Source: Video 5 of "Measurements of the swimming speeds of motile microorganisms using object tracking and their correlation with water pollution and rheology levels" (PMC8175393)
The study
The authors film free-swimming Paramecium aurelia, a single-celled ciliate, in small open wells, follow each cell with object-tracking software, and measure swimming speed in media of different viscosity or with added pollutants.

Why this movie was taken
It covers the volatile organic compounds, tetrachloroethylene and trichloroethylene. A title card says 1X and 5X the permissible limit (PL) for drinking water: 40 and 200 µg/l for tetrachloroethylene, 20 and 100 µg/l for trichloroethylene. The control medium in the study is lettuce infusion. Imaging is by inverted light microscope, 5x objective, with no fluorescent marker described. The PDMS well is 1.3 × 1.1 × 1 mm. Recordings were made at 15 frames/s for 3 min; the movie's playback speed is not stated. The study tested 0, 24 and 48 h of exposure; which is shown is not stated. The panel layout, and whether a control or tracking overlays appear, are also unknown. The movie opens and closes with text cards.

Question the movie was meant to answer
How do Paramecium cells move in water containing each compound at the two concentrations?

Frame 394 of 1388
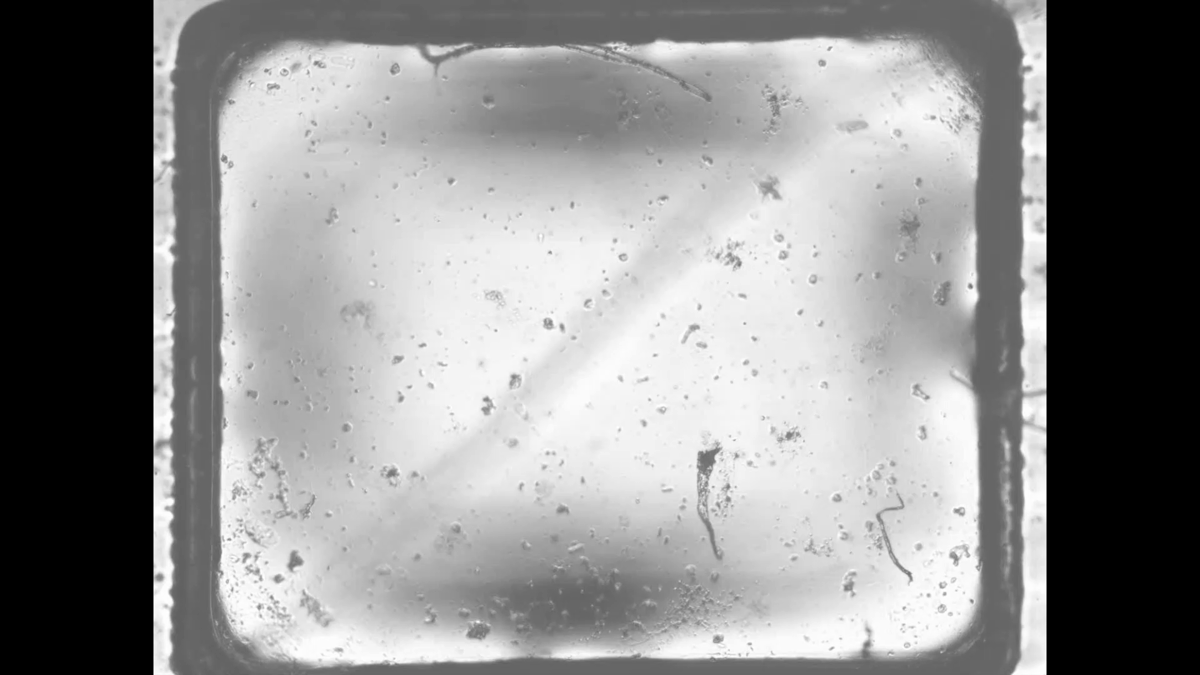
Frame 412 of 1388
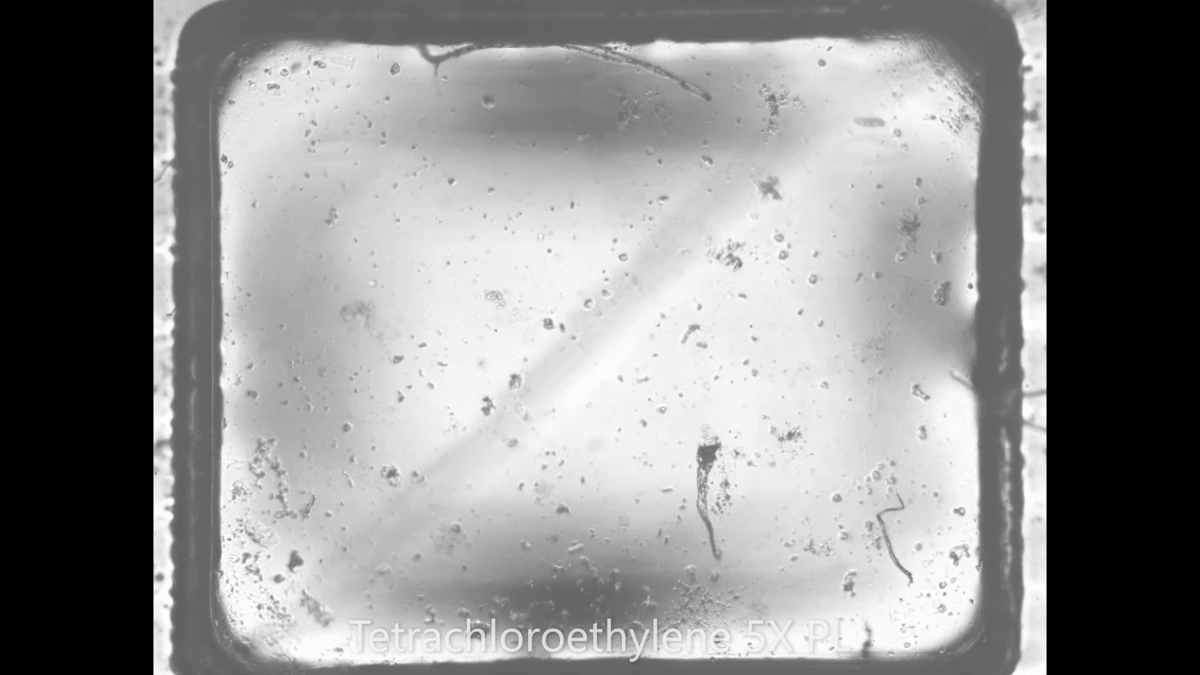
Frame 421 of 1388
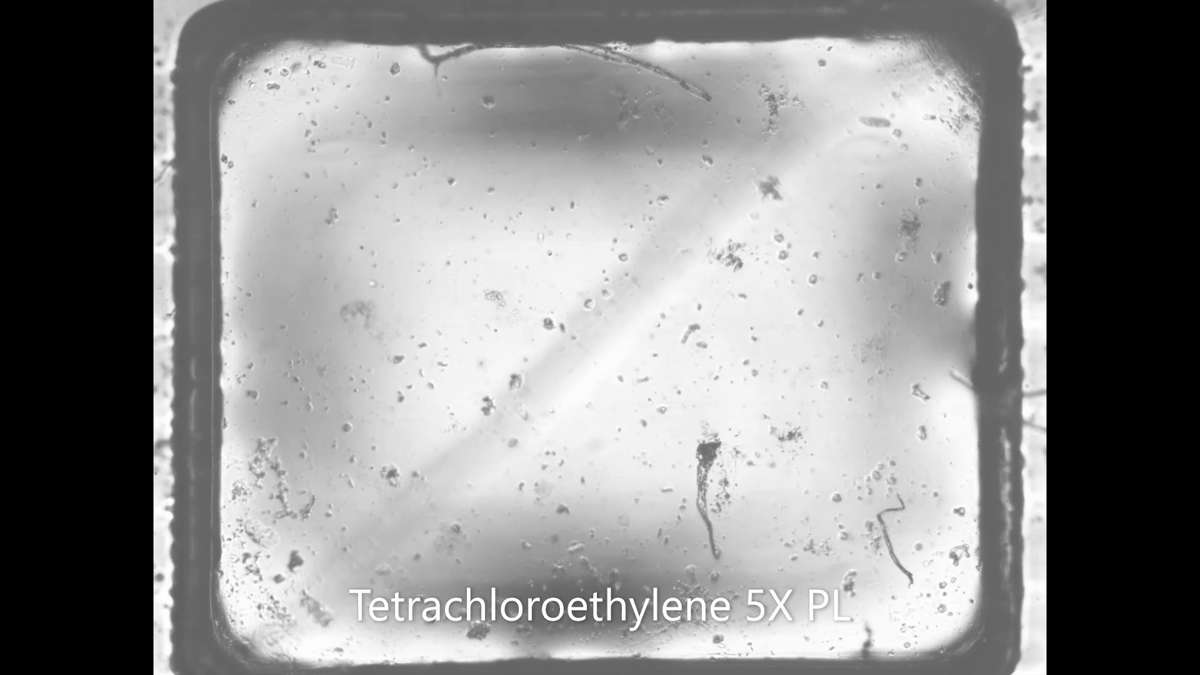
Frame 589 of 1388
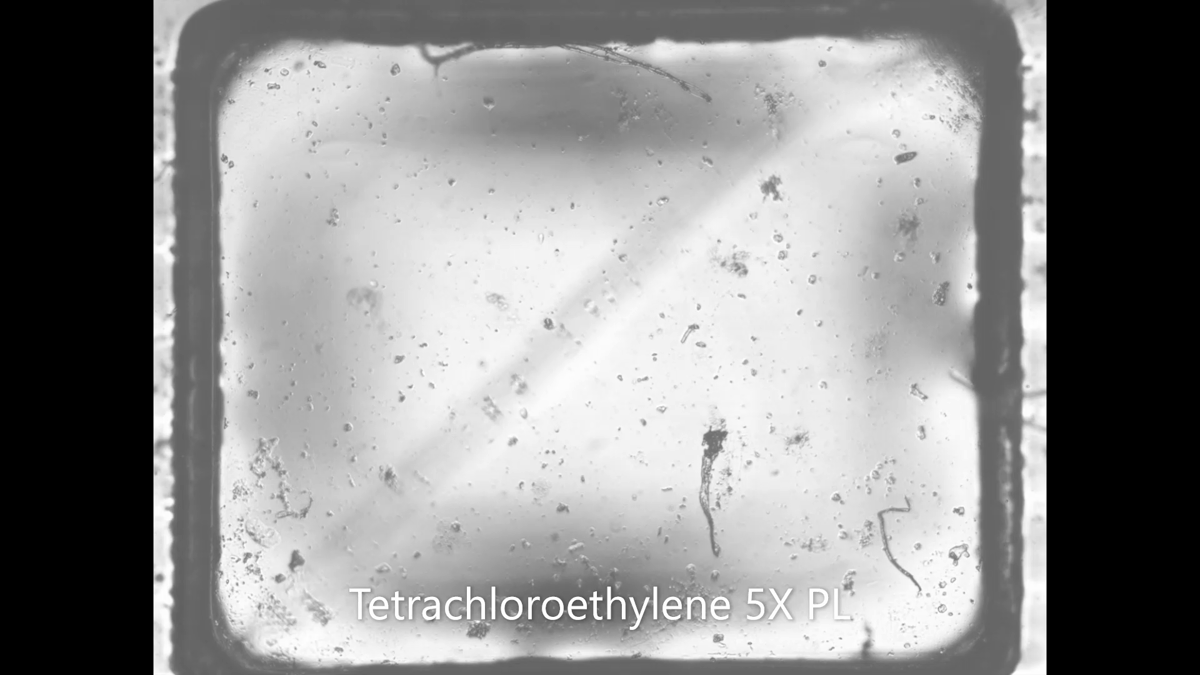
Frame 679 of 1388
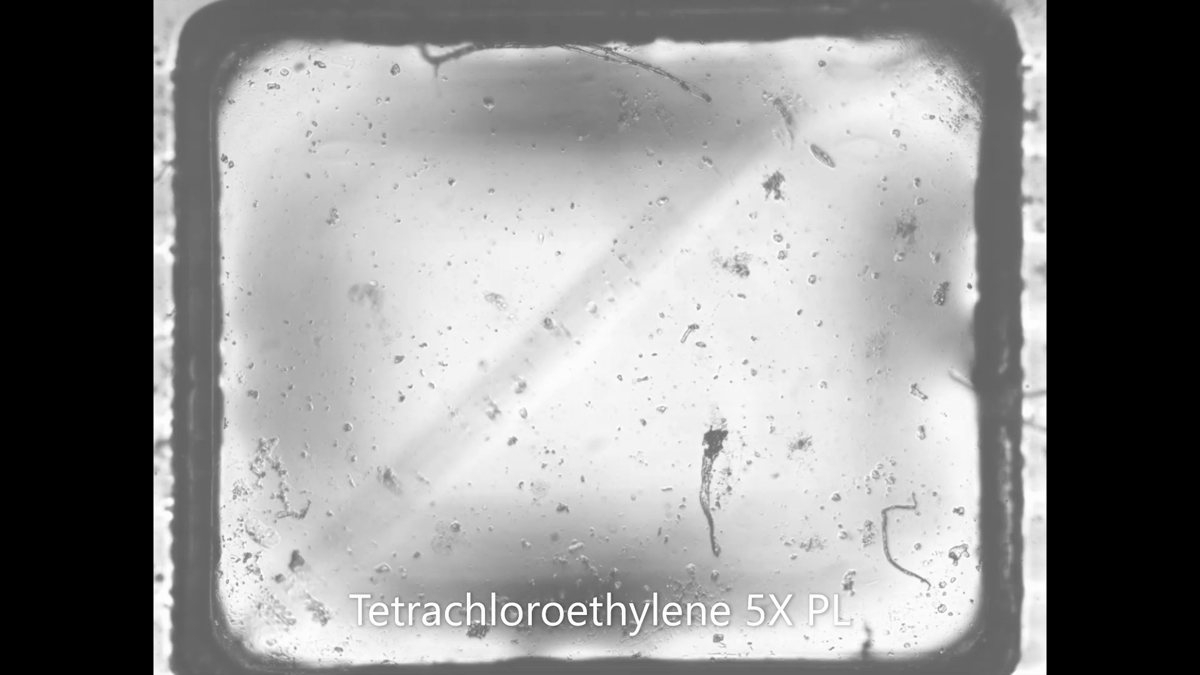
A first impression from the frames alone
A thin strand slowly bends from a nearly straight shaft into a bow while its neighbours stay put. At frames 394-475 the strand is a short hook with a fairly straight oblique shaft. By 589 the shaft is bowed, and by 665-679 it is a clear C-shape: the middle drops almost vertically and the free lower end has moved toward the near side wall by very roughly a tenth of the strand's length (by eye). The hook also opens. The globules and clumps around it and the side wall keep their places, so stage drift or refocusing does not explain it. The notes treat such strands as inert fibre. It could be a living filament (gliding or flexing filamentous bacterium, cyanobacterium or fungal hypha, or a sluggish thin worm), a plant fibre taking up water, or a dead fibre pushed by unseen microbes or weak local flow. If alive, it is an unreported mover in the 5X water and an object the tracker could confuse with a Paramecium.

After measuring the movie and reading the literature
A crooked strand probably rolls rather than bends
One thin strand that seems to bend by itself in polluted water is most likely a crooked piece of debris turning over in depth, because its outline also grows by about a fifth to a quarter as it 'bends', although what turns it was not tested.

The strand in the lower right of the tetrachloroethylene 5X well really does change shape. It is one strand in one clip, traced in 100 of 100 kept frames. Its shaft first straightens (bend 29 to about 12 degrees by frame 487), then curves to about 66 degrees by frame 694, and its lower end swings about 20 px sideways. Grains beside it hold within about 0.2 px and the clip has no internal cut, so the first reader was right that stage drift does not explain it.

Bending in the image plane does not explain it either. As it 'bends', its outline grows by 18-25%, although tail-tracing jumps inflate the automatic value. The hook arm goes from 27 to 34 px and the end piece from 8 to 21 px, while the free top piece shortens. A planar strand with pieces of fixed length misses the landmarks by 1.95 px; one crooked rigid body turned in depth fits to 0.64 px. If the strand does not stretch, it must turn out of the plane. Rigidity is not shown: in my control, 11 of 11 simulated planar bends could also be fitted by a rigid body, at 0.4-0.9 px. The landmarks were placed once, by hand, in six frames.

What turns it is untested. Loose material in the well does drift: 3 of 4 flocs moved 10-11 px and a larger fibre's head 15 px. But several measurements speak against one simple flow. Only 1 of 76 blocks moved more than 3 px, the floc touching the strand moved about 2 px in the opposite direction to the strand's ends, the larger fibre moved early while the strand turns late, and another strand in the same well moved 0.7 px. No Paramecium is near the strand in the 28 crops viewed; smaller microbes were not tracked.

In 8 other clips, 0 of 12 strand patches showed a clear change of this kind. Six were still (0.11 px or less), one moved 0.25 px, and five, in Ery 1X, TCE 5X and Cu 5X, shifted or changed look and were not resolved. Each condition is a single clip, so nothing can be said about the pollutant.

The parts of the paper I read and viewed describe none of this; debris is only 'impurity in the media'. SFig 2 was read as a legend only. Turning of curved fibres in flow is well known; gliding cyanobacteria that buckle travel along their axis, which I did not see here.

I conclude that this is most likely (about 75%) an inert, crooked debris fibre moving passively. A living filament remains possible at about 10%. Depth-resolved imaging, autofluorescence or a cell-free well would decide.

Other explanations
1. Three-dimensional elastic bending or unrolling of a dead, partly stuck fibre: about 15% (inside the passive 75%). For: mid-shaft moves slightly left while both ends move right. Against: must also leave the plane to explain the lengthening.
2. Living filament (cyanobacterium, hypha, filamentous bacterium) or sluggish worm: about 10%. For: slow late-accelerating change not matched by its nearest floc. Against, by eye only: no gliding along its axis, no travelling wave, sharp kinks, thin frayed ends.
3. Pushed by cells: about 8%. No Paramecium is near the strand in the 28 crops viewed. The 326 px minimum distance of a check is weak, since the tracker searched only the upper right of the well. A small pale swimmer is at the elbow by about 667-694 and near it at 637; smaller microbes were not tracked, and jerks against contacts were not tested.
4. Focus, refraction or stage artefact alone: about 3%. The sliding diagonal band alters shading, but adjacent grains hold to about 0.2 px.
5. Something else, including real lengthening: about 4%.
Pollutant effect: not testable; one clip per condition with different debris.

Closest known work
PMC13385021 (opened in passages), nearest: curved fibres in turbulent channel flow, reviewing Jeffery rotation and rotation of rigid curved fibres in shear. Same: crooked passive fibres reorient in flow. Differs: simulation of flexible fibres in turbulence, not debris in a nearly still well. What is left as new is only one incidental example.
PMC11178357 (opened in passages): gliding filamentous cyanobacteria buckling at obstacles. Same: a filament of similar length curving. Differs: they glide along their axis; no gliding seen here.
PMC11008250 (not opened): settling of 50-600 um nylon and polyester fibres.
PMC9326267 (not opened): bending stiffness of filamentous cyanobacteria in flow.

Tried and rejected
- Stage drift or cut: rejected.
- First two tracers failed: template tracking slipped at the ends; the ridge component caught only part of the shaft. The third traced all frames, with jumps at the tail.
- Rigid 3D fit as proof: rejected by my own control, 11 of 11 simulated planar bends fitted it too. The fixed-length planar test was kept.
- Uniform flow in the well: not supported; directions and timings of flocs differ.
- Paramecium distance: crude tracker, limited search window.
- Searches for curling or swelling cellulose fibres found nothing closer.

